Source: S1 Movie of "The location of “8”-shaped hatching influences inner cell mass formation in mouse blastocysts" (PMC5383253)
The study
The authors make mouse embryos by IVF (B6D2F1 eggs, ICR sperm), culture them in KSOM medium at 37 °C in 5% O2, 5% CO2 and 90% N2, and follow each one individually to ask how the way a blastocyst leaves the zona pellucida (the coat around the embryo) relates to the form of its inner cell mass. Embryos are sorted by hatching mode from the time-lapse record, and stained at 120 h after insemination.

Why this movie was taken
It is the example of one of the hatching classes. A single untreated embryo is filmed in a Primo Vision culture dish in transmitted light, in greyscale, with no fluorescent marker. There is one panel, with no printed clock, labels or scale bar. The system took an image every 5 min, up to 120 h after insemination; the start time of this clip is not stated, and many movie frames are repeats.

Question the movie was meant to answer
How do the shape and size of the embryo, and its relation to the zona pellucida, change over time?

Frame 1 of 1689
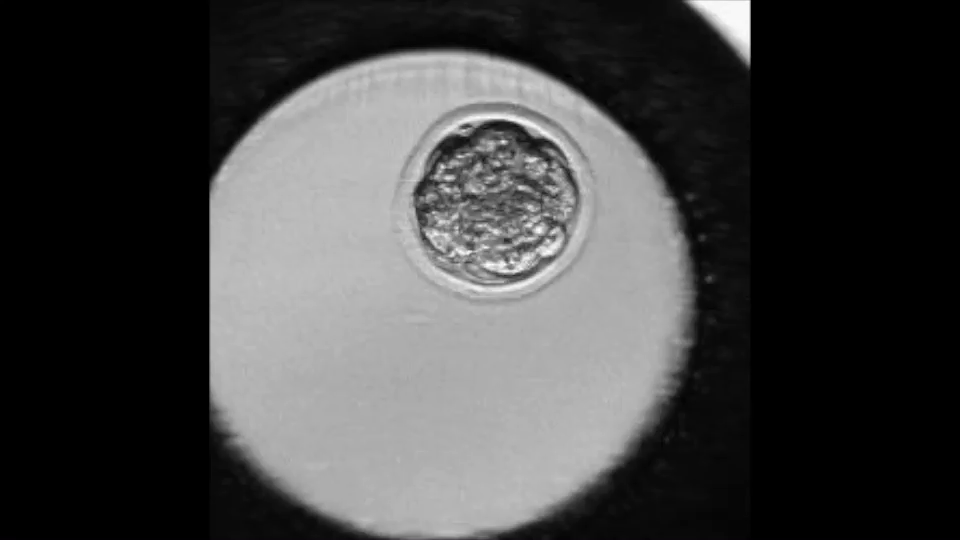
The embryo here is at the morula stage, a solid ball of cells that has not yet opened a clear blastocoel. Its blastomeres are pressed together into one granular mass, and shallow lobes on the surface still mark the outer cells, so compaction is probably advanced but not perfectly smooth. Single cells cannot be counted in this unlabelled view. The mass nearly fills the zona pellucida, an intact, evenly thick glycoprotein shell, leaving only narrow pockets of perivitelline space. A small body in one pocket may be a polar body or a cell fragment.

In mouse embryos generally, the outer cells become trophectoderm, seal their tight junctions and pump sodium inward with Na+/K+-ATPase. Water follows, partly through aquaporins, and the blastocoel grows while the inner cells gather at one side as the inner cell mass. Fluid pressure then stretches and thins the zona, and trophectoderm proteases are thought to help weaken it. Cultured blastocysts often collapse and refill repeatedly before squeezing out through a breach.

The experiment asks how this particular embryo makes its exit, and whether the route relates to the form of its inner cell mass. For now the zona is neither stretched nor breached, which gives the baseline for expansion.

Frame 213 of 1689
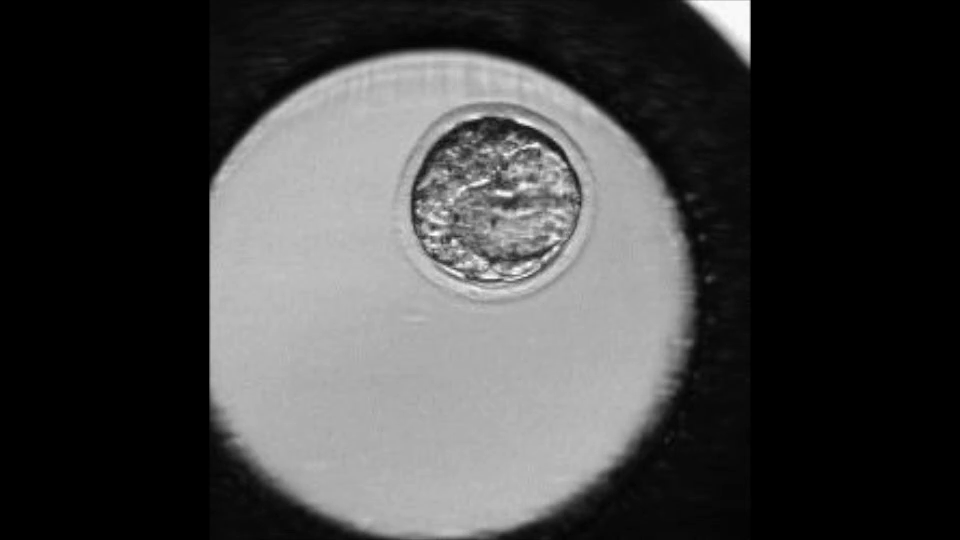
The embryo has cavitated and is now an early blastocyst: its outer cells are working as a sealed, pumping trophectoderm. The blastocoel first appears as a small, smooth-walled pocket against one flank. It then enlarges across roughly half the embryo, pushing the granular cells toward the opposite side, where the inner cell mass is probably gathering, though its border with overlying trophectoderm cannot be resolved.

Growth is not steady. Midway, the cavity becomes angular and the embryo draws back from the zona beside it, opening a small gap, before refilling. This looks like a brief partial collapse, perhaps from a leaking junction or from cells rounding up to divide; these frames cannot tell which.

By the end the lobes have smoothed into a taut, round outline and the perivitelline pockets have nearly closed. The zona's outer diameter has hardly changed, so the fluid has mostly taken up the spare room inside the coat, and real stretching of the zona has barely begun.

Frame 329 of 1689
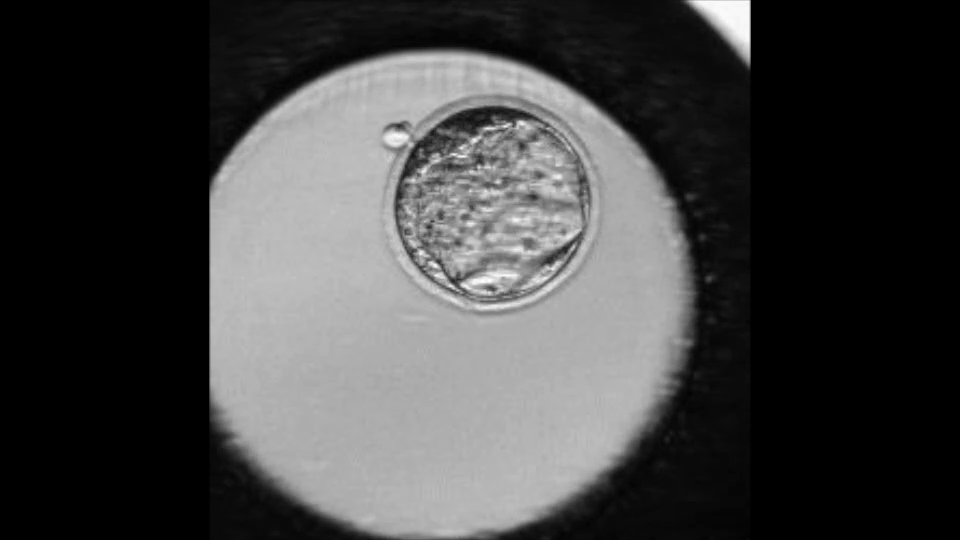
The embryo has become an expanded blastocyst, and its trophectoderm has begun to push against the coat and, it seems, through it. The blastocoel fills steadily, with no collapse visible here: embryo diameter rises by about 15%, roughly half again in volume if it is near spherical. The zona's outer diameter grows by about a tenth while its wall thins, so pumped fluid is now stretching the coat itself. The granular cells flatten toward one side as a crescent that probably includes the inner cell mass, and trophectoderm elsewhere is drawn into a thin layer, with thicker wedges of cells remaining in places.

Late in the interval a tiny bleb appears outside the zona, beside this crescent, then swells into a rounded vesicle joined to the coat. The likeliest reading is a trophectoderm projection forced through a small breach; an extruded cell fragment is possible. The embryo stays taut, so any opening has not drained the blastocoel. Whether this becomes the exit is still open.

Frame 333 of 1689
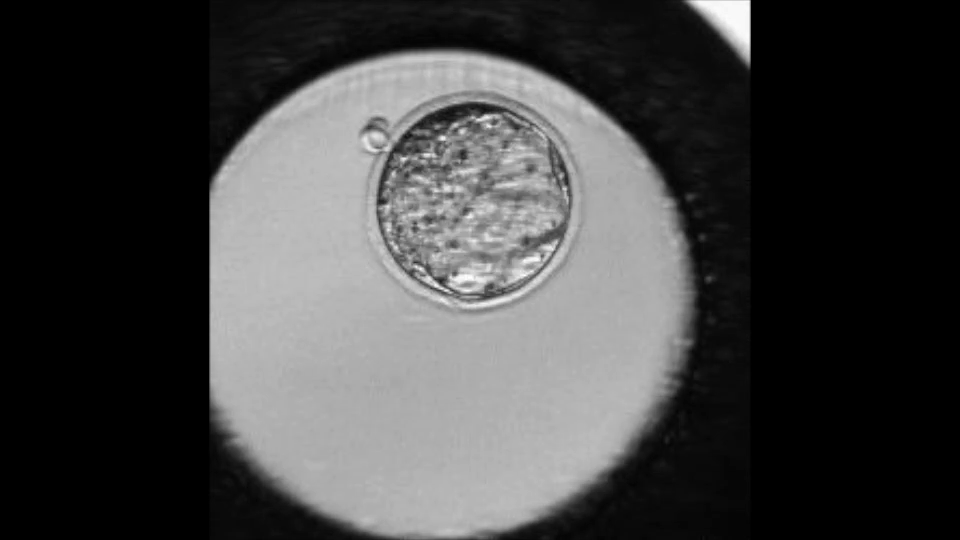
The blastocyst holds its volume over this short interval: embryo and zona diameters are unchanged within measurement error, so there is neither visible net filling nor collapse. The trophectoderm seal therefore still appears intact.

The embryo shifts in the dish as one unit, and the external vesicle travels with it, keeping its place on the zona. This supports a physical attachment, though a trophectoderm projection and an adhering fragment both remain possible. The vesicle looks two-lobed and has not clearly grown, and the zona beside it shows no widening gap.

Inside, the trophectoderm wedges opposite the granular crescent change outline: those farthest from the vesicle look flatter, while another along the adjacent flank becomes more distinct. The cells may be respreading under pressure, but a slight roll or focus change accompanying the shift could give the same view, and would also explain the crescent's less definite inner border. Hatching has not visibly advanced.

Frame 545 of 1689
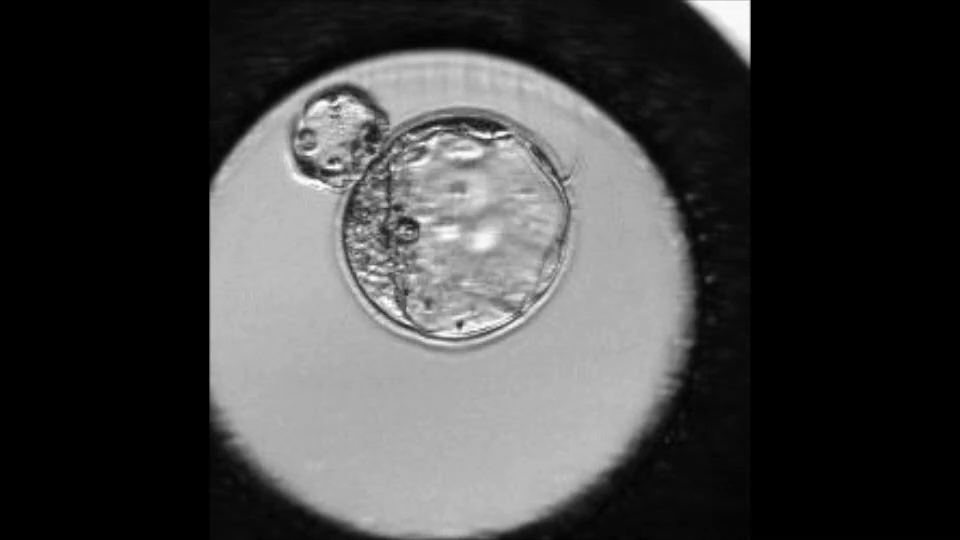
The trophectoderm is now herniating through the zona, and the outside part has begun to collapse and refill while the blastocyst inside keeps inflating. The authors' on-screen label identifies the outside material as trophectoderm, which settles the earlier doubt in favour of a projection over a fragment. It begins as two small lobes, and one lobe swells into a clear vesicle. That vesicle empties abruptly near frame 443, losing about a third of the projection's outline area, and refills. It crumples again near frame 492, losing about half, then recovers as a rounded, apparently multicellular sac roughly three times its starting width. A leak or an actomyosin contraction could empty it; the fast loss and slow recovery suit resealing and renewed pumping.

The body inside the coat widens by about 15% and the zona by about 10%, its wall thinning, with no matching collapse. The breach must therefore be narrow or plugged by cells. Inner pressure probably pushes cells outward, though no connecting channel is resolved.

The granular crescent gains a sharp border with the cavity as the embryo rolls around the second collapse, so the view as well as the cells may explain it. It probably contains the inner cell mass; the exit lies beside one end of it. The same roll reveals a fine strand on the zona's far flank, which could be a sperm tail, another trophectoderm projection or debris.

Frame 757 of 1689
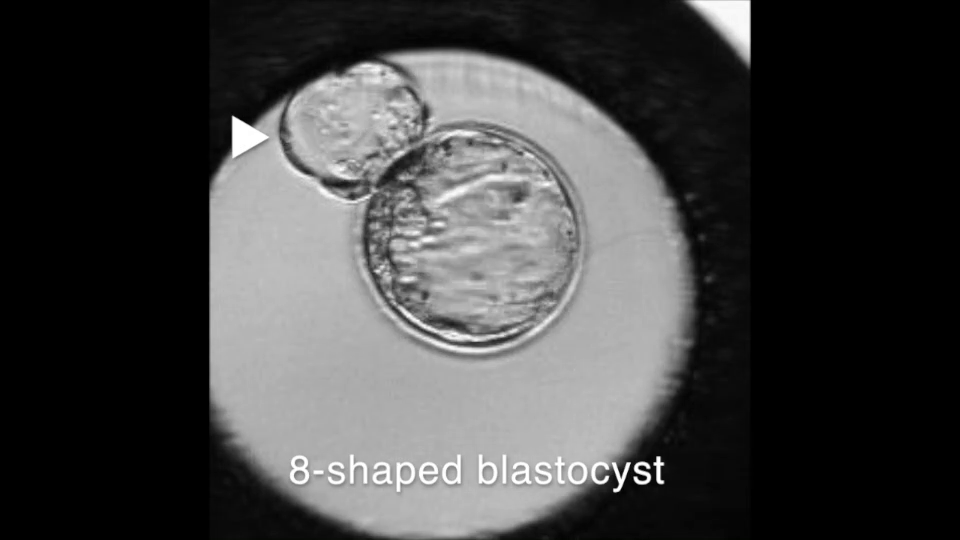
The blastocyst now bulges on both sides of its narrowly breached zona, the "8-shaped" state named by the authors' label. The trophectoderm sac outside pulses as it grows. It swells, drops suddenly near frame 585, partly refills, then shrinks and wrinkles over a longer spell to about frame 640. It refills to a smooth, full sac, collapses abruptly again near frame 714, losing more than a third of its outline area, and finally recovers to about 1.4 times its starting width. It behaves like a fluid-filled epithelium, with leaks or actomyosin contraction possibly causing each loss and renewed ion-driven water entry each recovery.

Meanwhile inflation inside the coat has stopped. The zona's diameter falls slightly, by a few percent, and the body within narrows by about 5%. Fluid and cells may be passing through the narrow neck, relieving pressure on the zona, although no open channel is resolved and a slow leak elsewhere would look the same.

Dark cells crowd the neck beside the granular crescent, whose inner border is now ragged, while granular cells line the sac's near side. Some inner cell mass could be drawn toward the exit, but trophectoderm would look the same here. The strand on the far flank now looks like one long filament, perhaps a sperm tail, a cell process or debris; no second hernia forms there.

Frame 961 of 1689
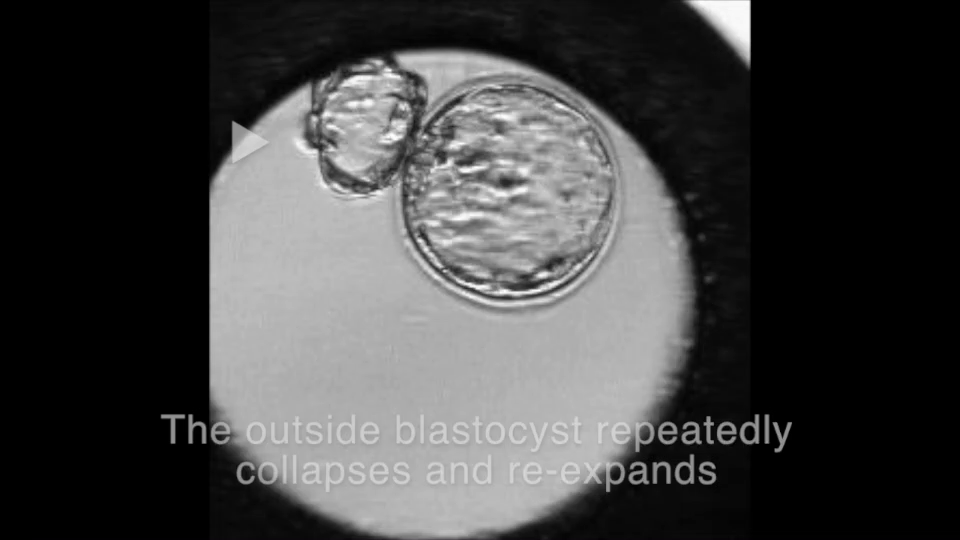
Both compartments lose volume in this interval, but not together. The body inside the coat retracts first: while the sac is still nearly full, the trophectoderm on the flank opposite the exit draws away from the zona, opening a gap that lasts until after the sac has crumpled. The inner body narrows by roughly 5%, then presses back against the coat. A leak or contraction of the inner compartment could do this. Some fluid might instead have passed into the sac, although the sac does not swell by a matching amount.

The sac wrinkles and shrinks over several steps between about frames 829 and 850 to a dark, thick-walled knot as its cells pile up. It then regains a clear cavity under a lumpy wall, ending about three-quarters of its starting width, probably through renewed pumping. The offset timing suggests that the dark cells packed in the neck can let the two compartments hold separate pressures. A small focus change during the retraction makes the exact sizes uncertain, and the zona's diameter changes by only a few percent.

A small cluster of rounded cells stands out where the inner body had retracted, then flattens from view. The granular crescent is harder to trace, but the embryo has shifted and perhaps rolled, so loss of inner cell mass cannot be inferred.

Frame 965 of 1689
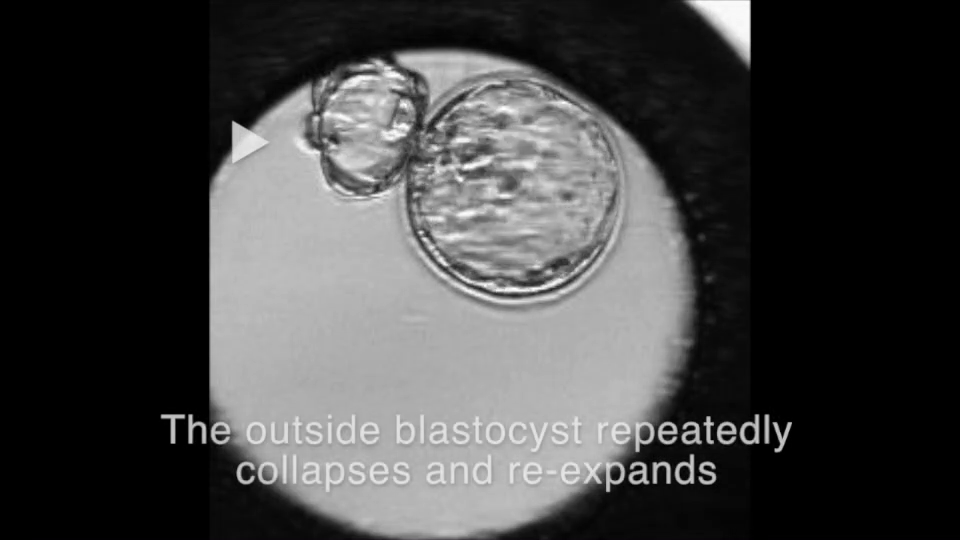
The blastocyst holds its two-compartment state: over this short interval the trophectoderm sac neither collapses nor clearly refills, and the body inside the coat stays inflated against an unbreached-looking far wall. Both keep their widths within measurement error, as does the zona, so any pumping and leakage are roughly balanced for now.

The encapsulated part shifts slightly away from the sac, which barely moves, yet the two stay joined at the dark, cell-packed neck. The join is therefore probably somewhat flexible, and nothing indicates that cells are being pulled through it. Inside, the mottled pattern of cells rearranges while the outline stays taut. A small roll or focus change could do this as easily as cell movement, so the inner cell mass still cannot be placed with confidence.

The sac's cavity looks slightly rounder beneath its lumpy wall, too small a change to call re-expansion. The authors' label describes repeated collapse and re-expansion of the outside part, consistent with the cycles seen earlier; this interval falls in a pause.

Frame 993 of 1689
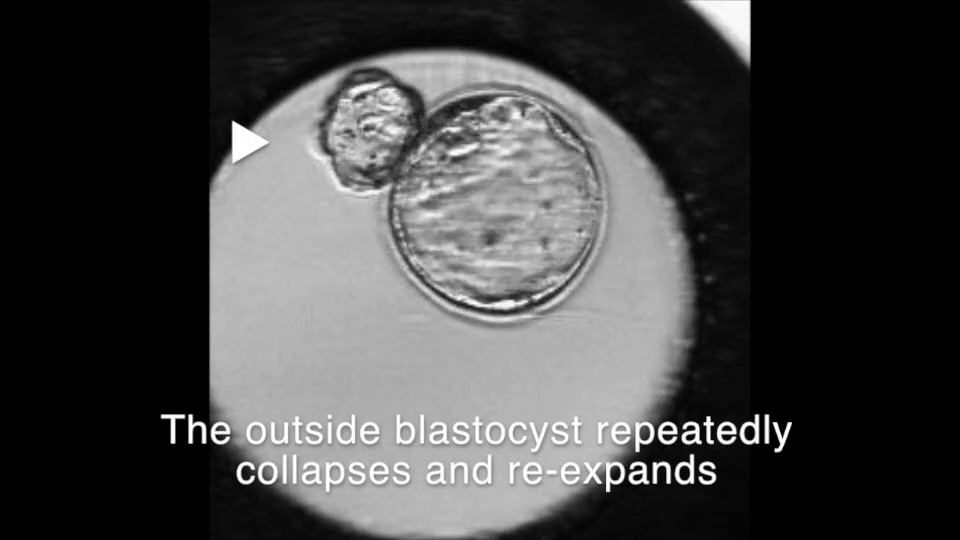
The trophectoderm sac outside the zona goes through another collapse and partial refill. It loses about a third of its width quickly, crumpling into a dense knot of cells, then widens more slowly to nearly nine-tenths of its starting size. Sudden emptying followed by gradual recovery fits a leak or an actomyosin contraction, then resealing and ion-driven water entry. The sac has not regained one clear cavity: several rounded outlines remain inside it, probably bunched cells or small fluid pockets.

The zona keeps its diameter throughout. The encapsulated body shows at most a slight, brief inward draw and a thicker-looking rim, then sits taut again. This supports a cell-packed neck that keeps the two compartments largely separate, though slow fluid exchange remains possible.

Granular cells now gather more distinctly beside the neck, with clearer blastocoel beyond. The inner cell mass may lie there, but the embryo has shifted and probably rolled, so this need not be migration.

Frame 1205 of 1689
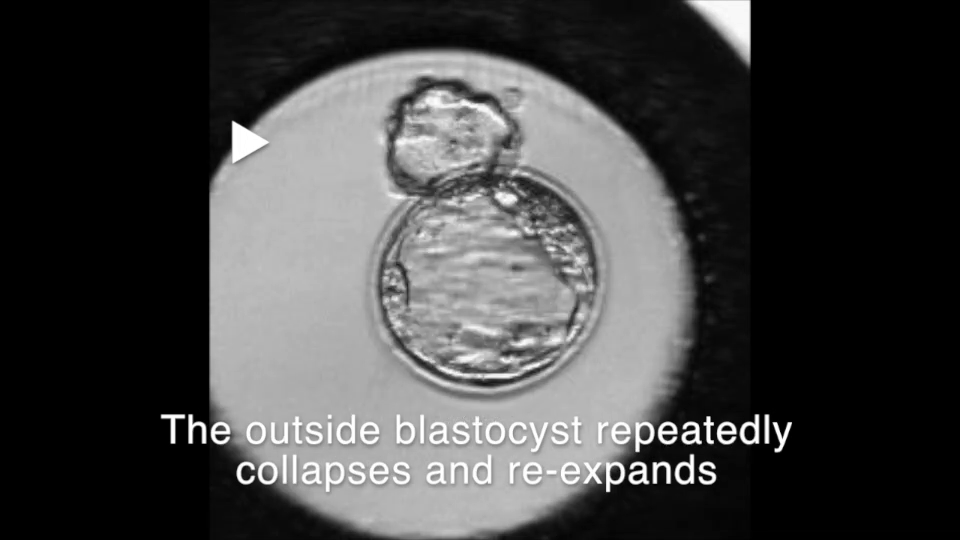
The trophectoderm sac outside the zona keeps cycling as a fluid-filled epithelium. It expands, collapses near frame 1050, expands, collapses near frame 1108, then reaches its fullest size in this interval. It does not keep that size: near frame 1186 it crumples abruptly, losing over a third of its length, and by the end has only partly refilled, still about a quarter wider than at the start. At its fullest it shows a clear cavity with separate rounded outlines across its wall, which are probably individual cells seen face-on. Renewed ion-driven water entry can explain each refill; a leak or actomyosin contraction can explain each loss. Small blebs appear on the sac, and a small round body finally lies beside it, perhaps an extruded cell or fragment.

The encapsulated body and zona keep nearly the same diameters, so the compartments still behave largely independently. The embryo jumps in the dish at two of the collapses and rolls enough for the sac to overlap the zona, then separate from it in view. This roll reveals a granular crescent with a sharp cavity border, beside the neck and still inside the zona; it probably contains the inner cell mass. A lens-shaped cell group on the opposite flank bulges into the blastocoel and is more likely trophectoderm. Hatching has not advanced to whole-embryo escape.

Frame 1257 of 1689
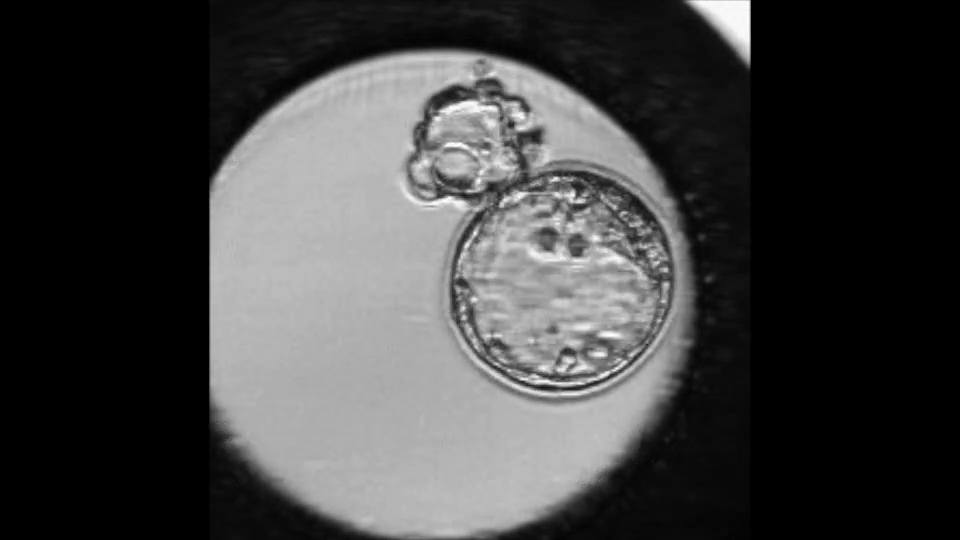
The trophectoderm sac outside the zona goes through another collapse and partial refill, and its wall is becoming less orderly. It first stays full, then grows lumpy and divided, shrinks to a crumpled cluster, and finally reopens a clear space. Its overall span recovers, but much of that is now rounded cells or blebs budding from the wall, around a smaller cavity and a smooth round vesicle, perhaps a swollen cell or separate fluid pocket. Repeated leakage or contraction may be loosening cell contacts, though cell death cannot be judged without a marker.

The zona and the taut body inside it keep their widths, again consistent with a plugged neck. Two dark, roughly cell-sized bodies emerge at the edge of the granular crescent, then appear over the blastocoel and stay paired. They could be cells shed from the inner cell mass or mural trophectoderm cells brought into view by the roll; these frames cannot show their depth. The crescent, probably holding the inner cell mass, remains inside the zona.

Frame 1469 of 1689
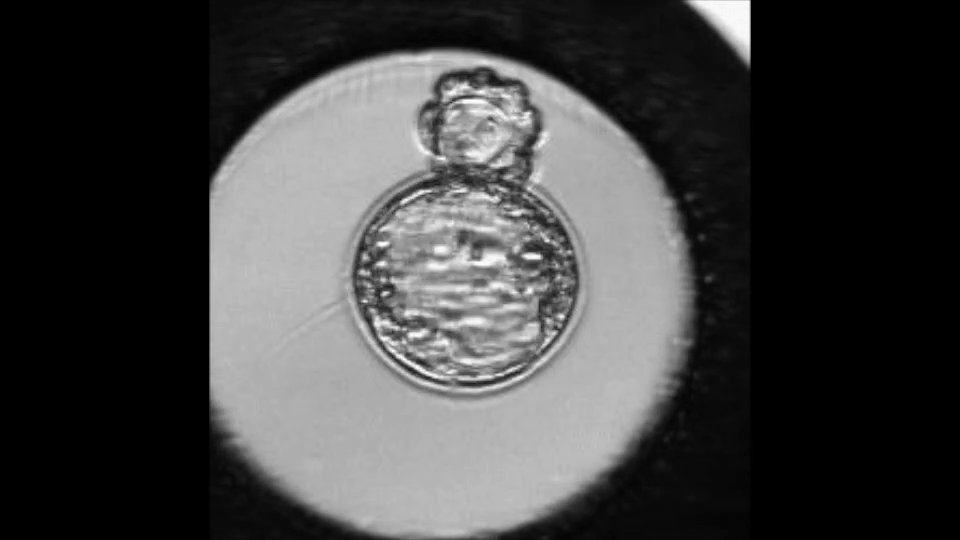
The trophectoderm sac goes through three rounds of filling and emptying, and the embryo still does not escape its coat. It first swells to its widest of the interval, about a third wider than at the start, around several clear spaces. Near frame 1290 it collapses abruptly to a dense cluster, its outline area falling by more than half, then reopens around a round vesicle. A second abrupt collapse follows near frame 1353. Afterwards it swells into its roundest, clearest form, with the lumps spread into a thinner wall, and finally shrinks again. Cells that can still flatten around a fluid space have probably kept much of their sealing and pumping capacity, so the disorder I noted earlier was at least partly reversible.

The encapsulated body now takes part. It narrows by about 3% at the first collapse. At the second it shrinks by about 6%, its trophectoderm rounds up, and a gap opens around much of its circumference, widest on the side away from the neck. The zona itself becomes about 3% narrower, as an elastic coat would when pressure drops, and both have recovered by about frame 1430. The shared timing suggests fluid exchange through the neck followed by loss to the outside, or a contraction or leak affecting both parts at once.

Granular cells now line both flanks, so the inner cell mass is harder to place; rolling could explain this, and also why the paired dark bodies are no longer distinct.

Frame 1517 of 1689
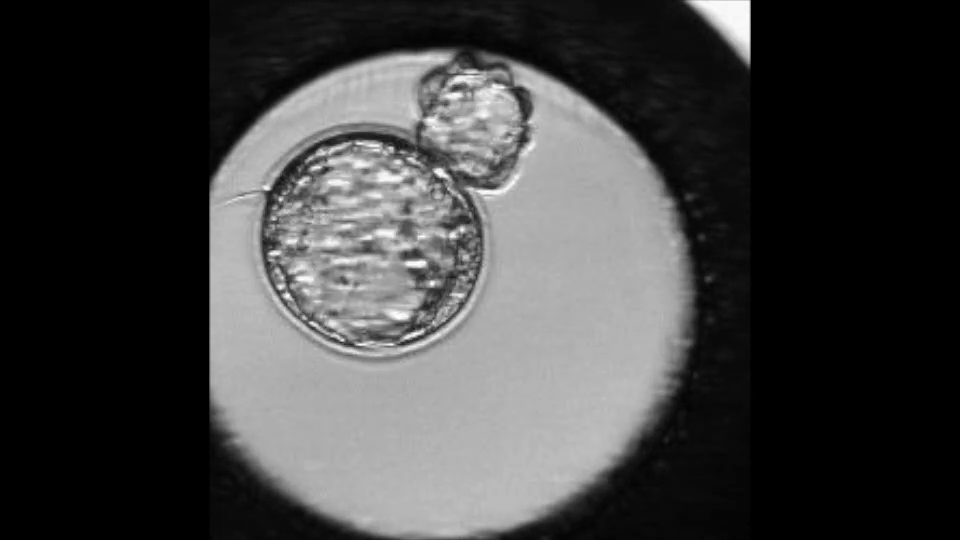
The trophectoderm sac goes through another refill. It first narrows by about a tenth, then widens steadily by roughly a fifth, as its rounded cells spread into a thinner, scalloped wall around one clear cavity. This again fits resealing and ion-driven water entry, so the wall still works as an epithelium. At the end the sac becomes narrower but longer, with an angular tip. This could be the start of another contraction or leak, or just a changed view, because the embryo moves at the same time.

The zona keeps its diameter. The encapsulated body looks slightly angular early on, then sits taut. The dark cells at the neck become less bulky, perhaps flattening as the sac fills, but none can be followed through the breach.

The sac and the far-flank filament swing together by about 35°, so both are probably anchored to the embryo or its coat. The denser granular band turns with them and probably holds the inner cell mass, still inside the zona. The opposite flank now looks thinner, through cell spreading or roll.

